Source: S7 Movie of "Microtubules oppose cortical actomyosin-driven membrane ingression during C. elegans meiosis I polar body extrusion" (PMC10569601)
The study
The authors use live spinning disk confocal imaging of C. elegans oocytes to study how microtubules and their regulators relate to the cell cortex and membrane during meiosis I, when a polar body is extruded.

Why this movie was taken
To compare cortical non-muscle myosin II in control oocytes and oocytes lacking microtubule regulators. Six labelled panels, each one oocyte dissected out of the worm: control and cls-2(or1948), a CLASP null mutant (top); klp-7(RNAi), kinesin-13 knockdown, alone and with cls-2(or1948) (middle); zyg-9(RNAi), chTOG knockdown, alone and with cls-2(or1948) (bottom). Cyan: GFP-tagged myosin II NMY-2, projection of the five surface-most planes. Magenta: mCherry::H2B histone (chromosomes), projection of five internal planes; oocyte chromosomes lie at the left, anterior end. Meiosis I anaphase B; the methods give 10 s between time points and 1 µm between planes. No clock is printed. Panels go black at different times as each recording ends. Scale bar unlabelled, probably 10 µm as in the matching figure.

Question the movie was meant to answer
How is cortical myosin II distributed over time in each genotype, and does it differ from control?

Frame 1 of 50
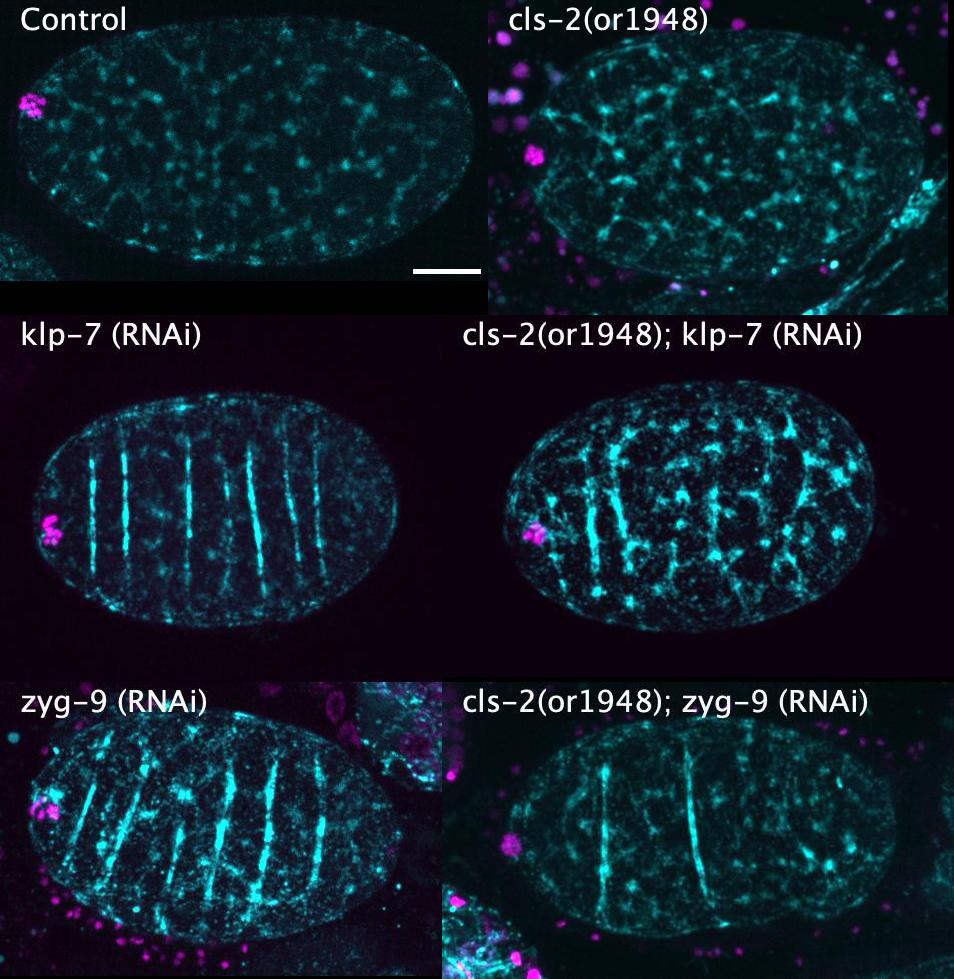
Each panel shows one oocyte in meiosis I, with a small acentrosomal spindle at its anterior end. Its cortex is a thin actomyosin sheet under the membrane, where NMY-2 filaments pull on actin to generate tension. In normal anaphase, contractility rises across the whole cortex and makes transient furrows, while a myosin ring forms over the spindle and pinches one chromosome set into the polar body. The movie asks whether losing CLASP (CLS-2), kinesin-13 (KLP-7) or chTOG (ZYG-9), which control microtubule growth and stability, alters that contractile cortex.

The control cortex holds NMY-2 in scattered patches joined by short, irregular strands, with no obvious overall direction, and the cls-2 mutant has a similar but somewhat more connected mesh. In klp-7(RNAi) and zyg-9(RNAi), myosin is instead concentrated in several long bands running across the oocyte's long axis. The doubles are mixed: two strong bands plus patches. The bands probably mark aligned contractile bundles, perhaps lining furrows, but geometry or timing could contribute, since the panels may not start at the same stage. Brightness differences between single oocytes could also reflect expression or display. The chromosomes sit in compact anterior clusters, with no clearly separated sets and no polar body resolved.

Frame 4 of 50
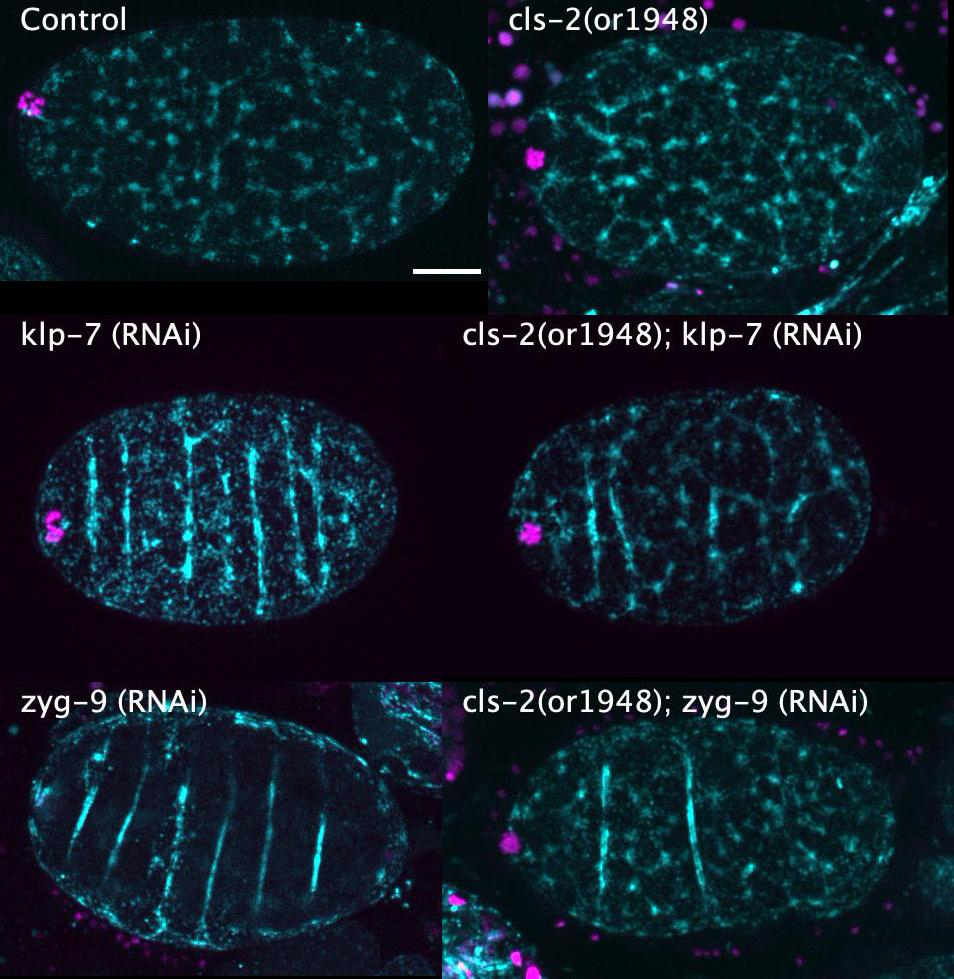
The myosin bands last longer than the control's patchwork. Over about 30 s, both transverse bands in cls-2; zyg-9 and most of those in klp-7(RNAi) hold their positions, whereas the control cortex has already rearranged much of its pattern of small patches and short strands. That fits NMY-2 foci turning over within tens of seconds, as in the zygote cortex, while the bands are probably stabler bundles. The cls-2 mutant builds no long bands, yet its connected mesh keeps its layout almost as well as the bands do, so persistence here is not limited to aligned bundles.

The zyg-9(RNAi) oocyte gives a clue to the bands' shape. Its surface mesh and most of its chromosome signal vanish in a single step, probably because the focal planes moved deeper, yet the bands remain as lines across a dark interior. Myosin therefore probably lines folds reaching inward, which strengthens the furrow interpretation.

In klp-7(RNAi), fine puncta fill the cortex between bands and one band gains a side branch; this could be recruitment or a shallower focus. The cls-2; klp-7 oocyte's abrupt dimming is equally ambiguous, though its anterior bands persist.

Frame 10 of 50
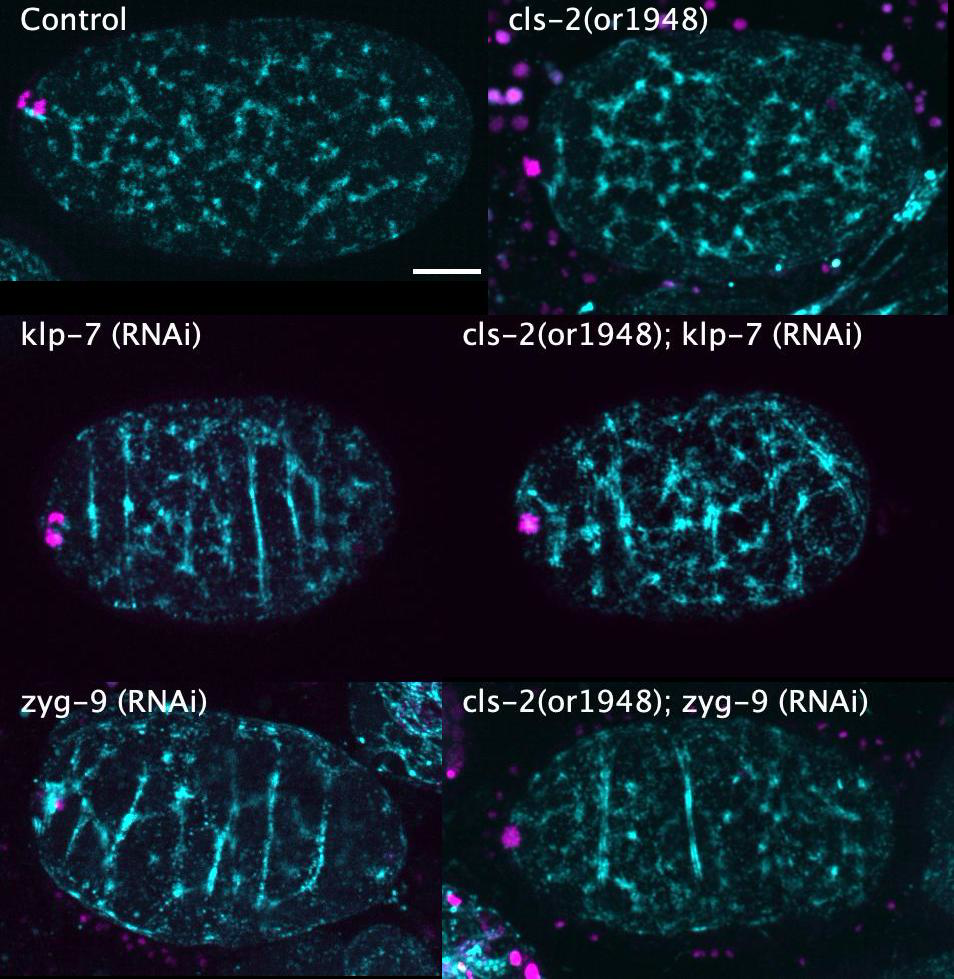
The myosin bands prove long-lived but reversible. Over about 60 s, the klp-7(RNAi) oocyte breaks up its central band into patches and loses most of the puncta between bands, while two bands toward the posterior persist. Its cortex is probably letting some furrows relax as others stay under tension, though a focus shift could contribute. Both bands in cls-2; zyg-9 stay put, and the posterior one now looks double along part of its length, as expected if myosin lines the two walls of a fold.

In zyg-9(RNAi), anterior bands bend and link, and NMY-2 accumulates strongly beside the chromosomes, possibly the start of a polar body ring. The cls-2; klp-7 oocyte recovers its signal, so the earlier dimming was temporary; its bands become part of a coarse mesh with an oblique posterior bundle.

The control cortex keeps remodelling patches into short strands, and the cls-2 mesh does so more slowly. Control chromosomes now form two adjacent masses, consistent with anaphase separation, and a compact NMY-2 accumulation brightens against the inner mass. This is the control's counterpart of the zyg-9 cluster and may also be part of a forming ring, although no ring is resolved. The klp-7 chromosomes have split into two masses as well.

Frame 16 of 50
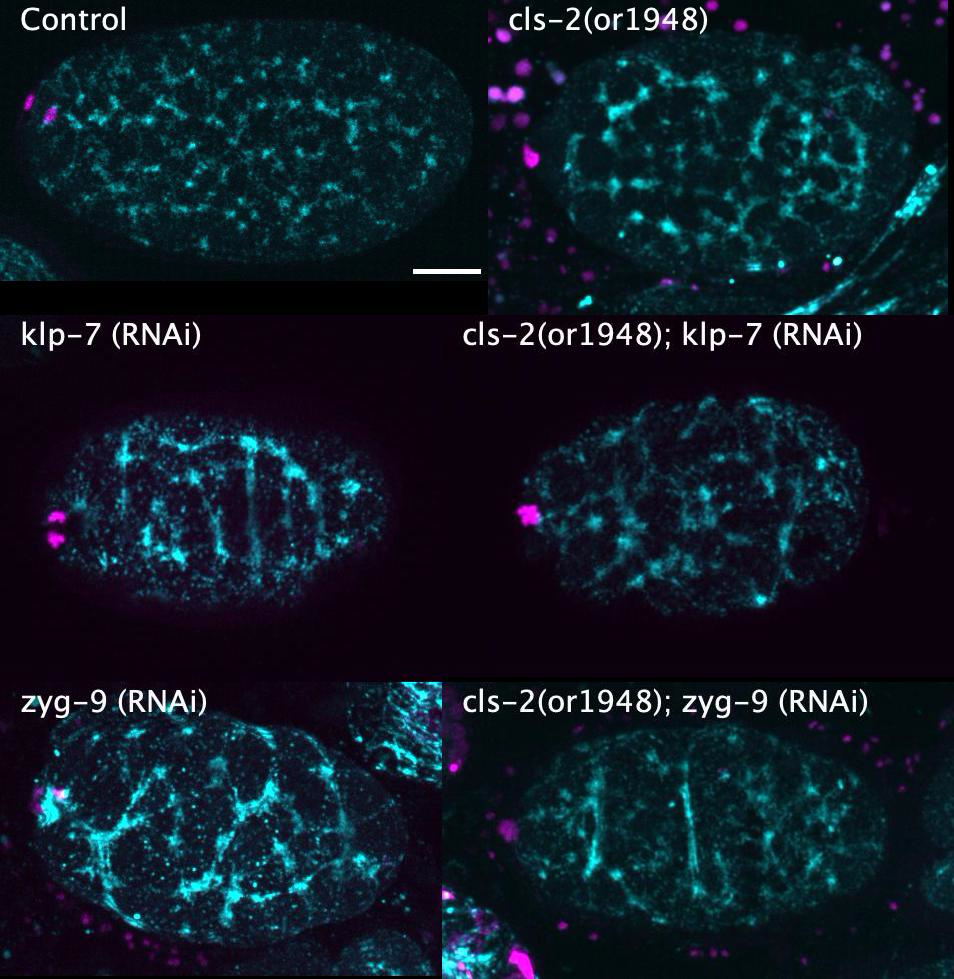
The long myosin bands now loosen in two of the mutants, so they are slow structures rather than permanent ones. In klp-7(RNAi), NMY-2 bands stay sharp for about 30 s, then the anterior one breaks up and the strongest posterior one becomes faint and broad, probably as furrows relax or move out of focus. In zyg-9(RNAi), parallel bands bend and join into thick branching cables, as expected if tension pulls neighbouring bundles together. The posterior band in cls-2; zyg-9 persists, while its anterior band fades and partly returns.

The cls-2 mesh coarsens into thick cables around myosin-poor areas, and the cls-2; klp-7 mesh dims as its outline becomes notched. Control myosin stays in fine, scattered patches.

Control chromosomes have separated, one set at the anterior edge and one further inside, as polar body extrusion requires. In klp-7(RNAi) the two sets instead lie side by side along the cortex. The zyg-9 chromosomes also resolve into two masses, with the myosin beside them still a cluster rather than a clear ring. In the cls-2 single mutant and both doubles I resolve only one mass.

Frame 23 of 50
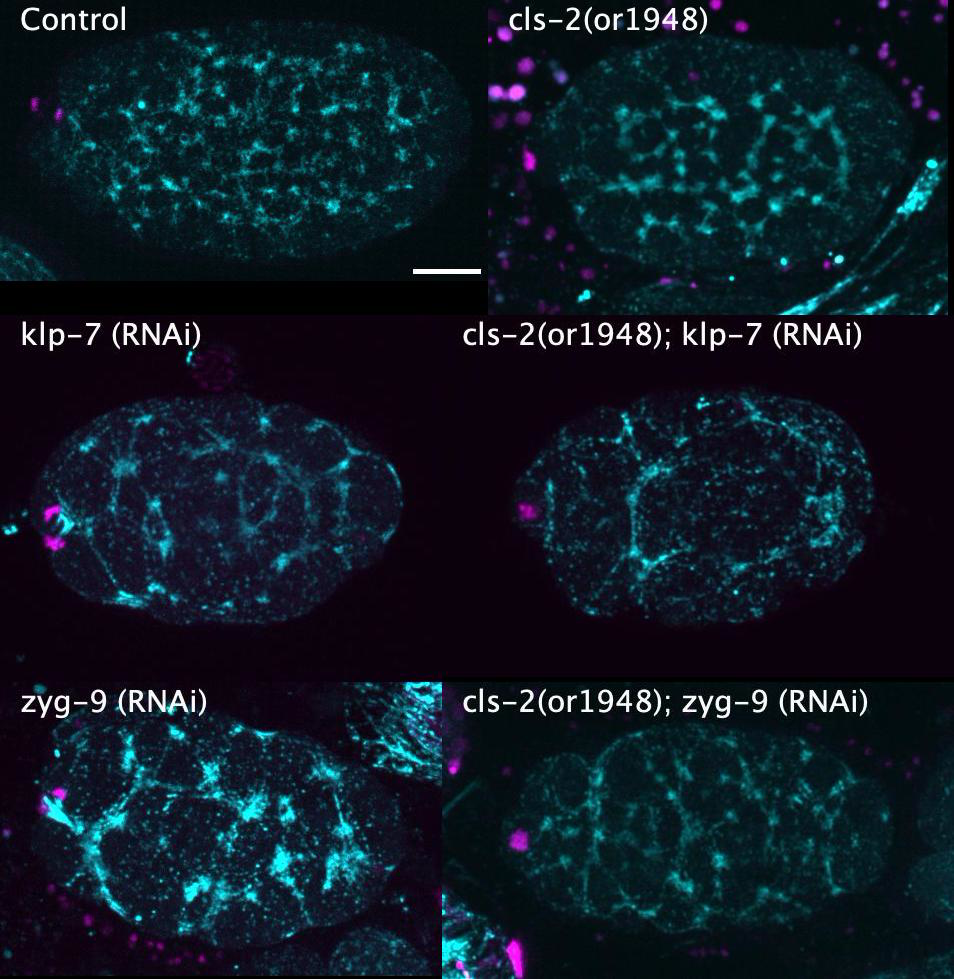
The control oocyte is now setting its outer chromosome set apart. Over about a minute, its NMY-2-labelled cytoplasm pulls back from around that set and then from between the two sets, leaving the outer one beyond the edge and a dent beside it. A polar body is probably forming there, though neither its membrane nor a ring is resolved. Across the rest of the control cortex, patches link into a slightly denser mesh without long bands; cls-2 keeps coarse cables.

In klp-7(RNAi), curved myosin bars appear between the chromosome sets within one time point and persist for about a minute, probably part of a polar body ring seen at an angle. Because the sets lie side by side along the cortex, that ring may cut between them rather than beneath one set. The oocyte's full outline appears at the same step, so a deeper focus probably helped reveal the bars and dim the bands.

In zyg-9(RNAi), the myosin cluster narrows into a wedge pointing inward beside the two chromosome masses, as a constricting ring could, while the posterior cables break into clumps. Both bands in cls-2; zyg-9 fade gradually into a mesh, so even these yield. The cls-2; klp-7 oocyte strengthens an anterior transverse cable, but its large loop appears in one step, probably a focus change.

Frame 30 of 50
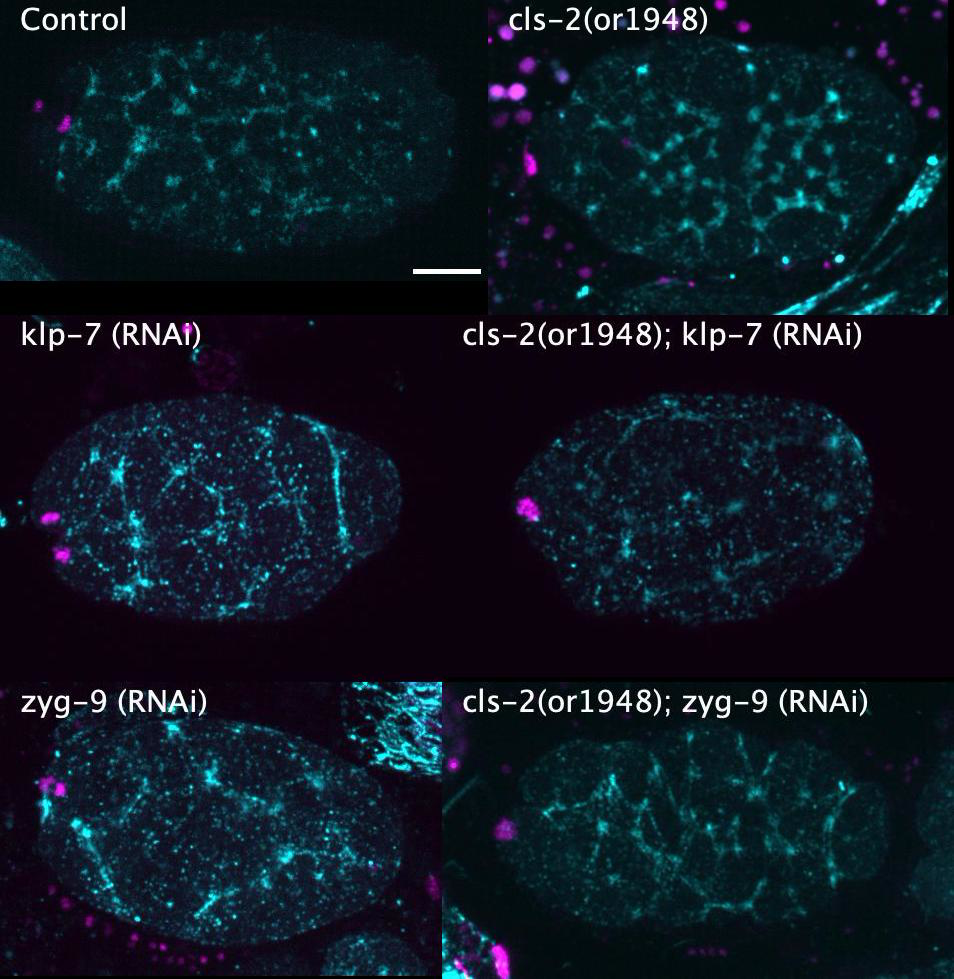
Cortical contractility now appears to wind down in some oocytes but not all. Control patches dim and thin out over about a minute, most toward the posterior, leaving a few anterior strands, while the outer chromosome set stays beyond the cortex. In zyg-9(RNAi), the thick cables and clumps shrink to remnants among puncta, and the wedge beside the chromosomes thins to a short bar. The neighbouring tissue stays bright, so bleaching is unlikely to explain this; NMY-2 filaments are probably disassembling as anaphase ends, although focus could contribute. The cls-2; klp-7 oocyte loses its loop and cable within one time point and dims further over about 30 s, yet its outline keeps its size, so disassembly is more likely than a focal shift.

The klp-7(RNAi) oocyte instead sharpens a long posterior band and partly pushes out one chromosome set. That set sits in a rounded bulge, indented from the rest of the oocyte where the curved myosin bars lie, and the two sets move further apart. This is probably a nascent polar body with its ring at the base. The bars then fade while the bulge is still present, so whether the ring closed is unclear.

In cls-2; zyg-9, the mesh gathers into oblique anterior cables and a posterior band returns, so its earlier fading was not final. The cls-2 cables break into smaller clumps without general dimming.

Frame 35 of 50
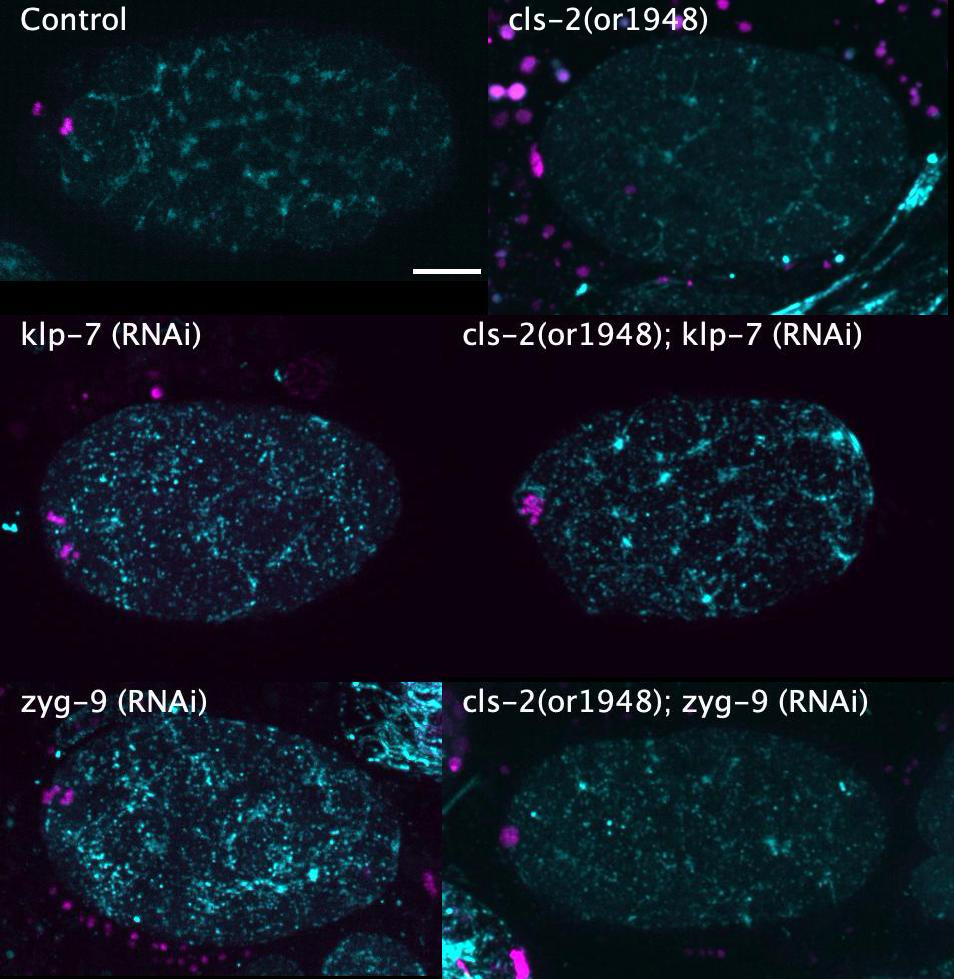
Global contractility now collapses in four oocytes: NMY-2 leaves its cables and stays as small puncta. In klp-7(RNAi), the posterior band breaks up over about 30 s and the anterior one follows; in cls-2; zyg-9, the mesh dissolves at a similar pace. Both outlines smooth toward an ellipse as myosin is lost, which fits furrows relaxing and is hard to attribute to focus alone. The klp-7 bulge flattens at the same time and the chromosome set inside it rejoins the main outline, so this polar body attempt probably regresses once its ring myosin is gone.

The cls-2 cables dim gradually beside muscle that stays bright, again favouring disassembly over bleaching, and its single chromosome mass stretches along the anterior edge. In zyg-9(RNAi), cables scatter into denser puncta, and the myosin bar beside the chromosomes disappears without a resolved polar body, so if it was a ring, it probably failed or left focus.

The cls-2; klp-7 oocyte instead gains bright foci and keeps its angular outline, so it is probably still contracting. The control declines more slowly: its patches and short strands keep losing intensity but remain, with the two chromosome sets well separated.

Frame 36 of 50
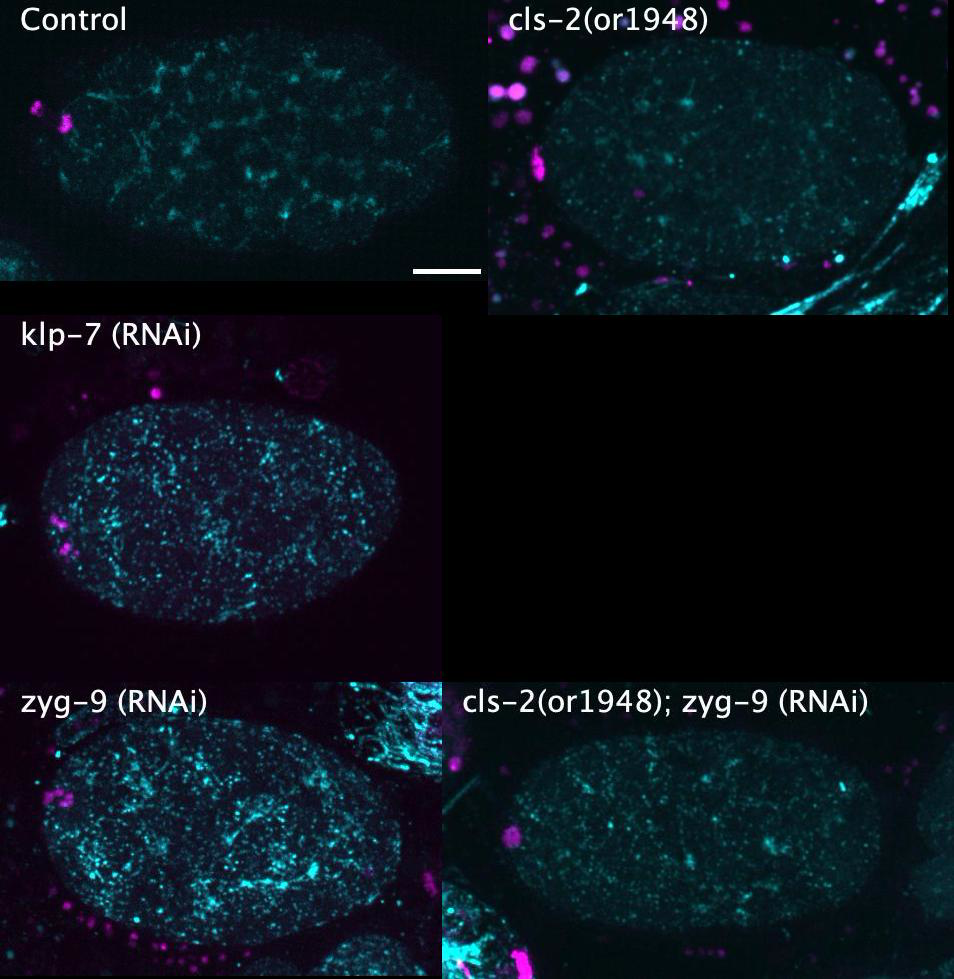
The remaining cortices change little over this 10 s step, but their myosin is still mobile. In klp-7(RNAi), the last posterior strands break up and the NMY-2 puncta regroup into loose clusters, while the outline stays a smooth ellipse. In zyg-9(RNAi), puncta also gather into patches and short strands toward the posterior. Small myosin assemblies are therefore probably still forming and dispersing, without building the long bands seen earlier. One time point cannot show whether this is renewed contractility. The cls-2 mesh fades a little further, and cls-2; zyg-9 keeps sparse puncta and small clumps.

Control retains its patches and short strands, with the two chromosome sets still well apart. The klp-7 sets instead move closer together, by about a fifth of their separation in this one step, with no indentation left between them. That fits both sets now sharing one cytoplasm after the bulge regressed. No polar body is resolved in any mutant.

The cls-2; klp-7 recording ends here, with its oocyte last seen angular and rich in bright myosin foci, so whether its cortex later relaxed is unknown.

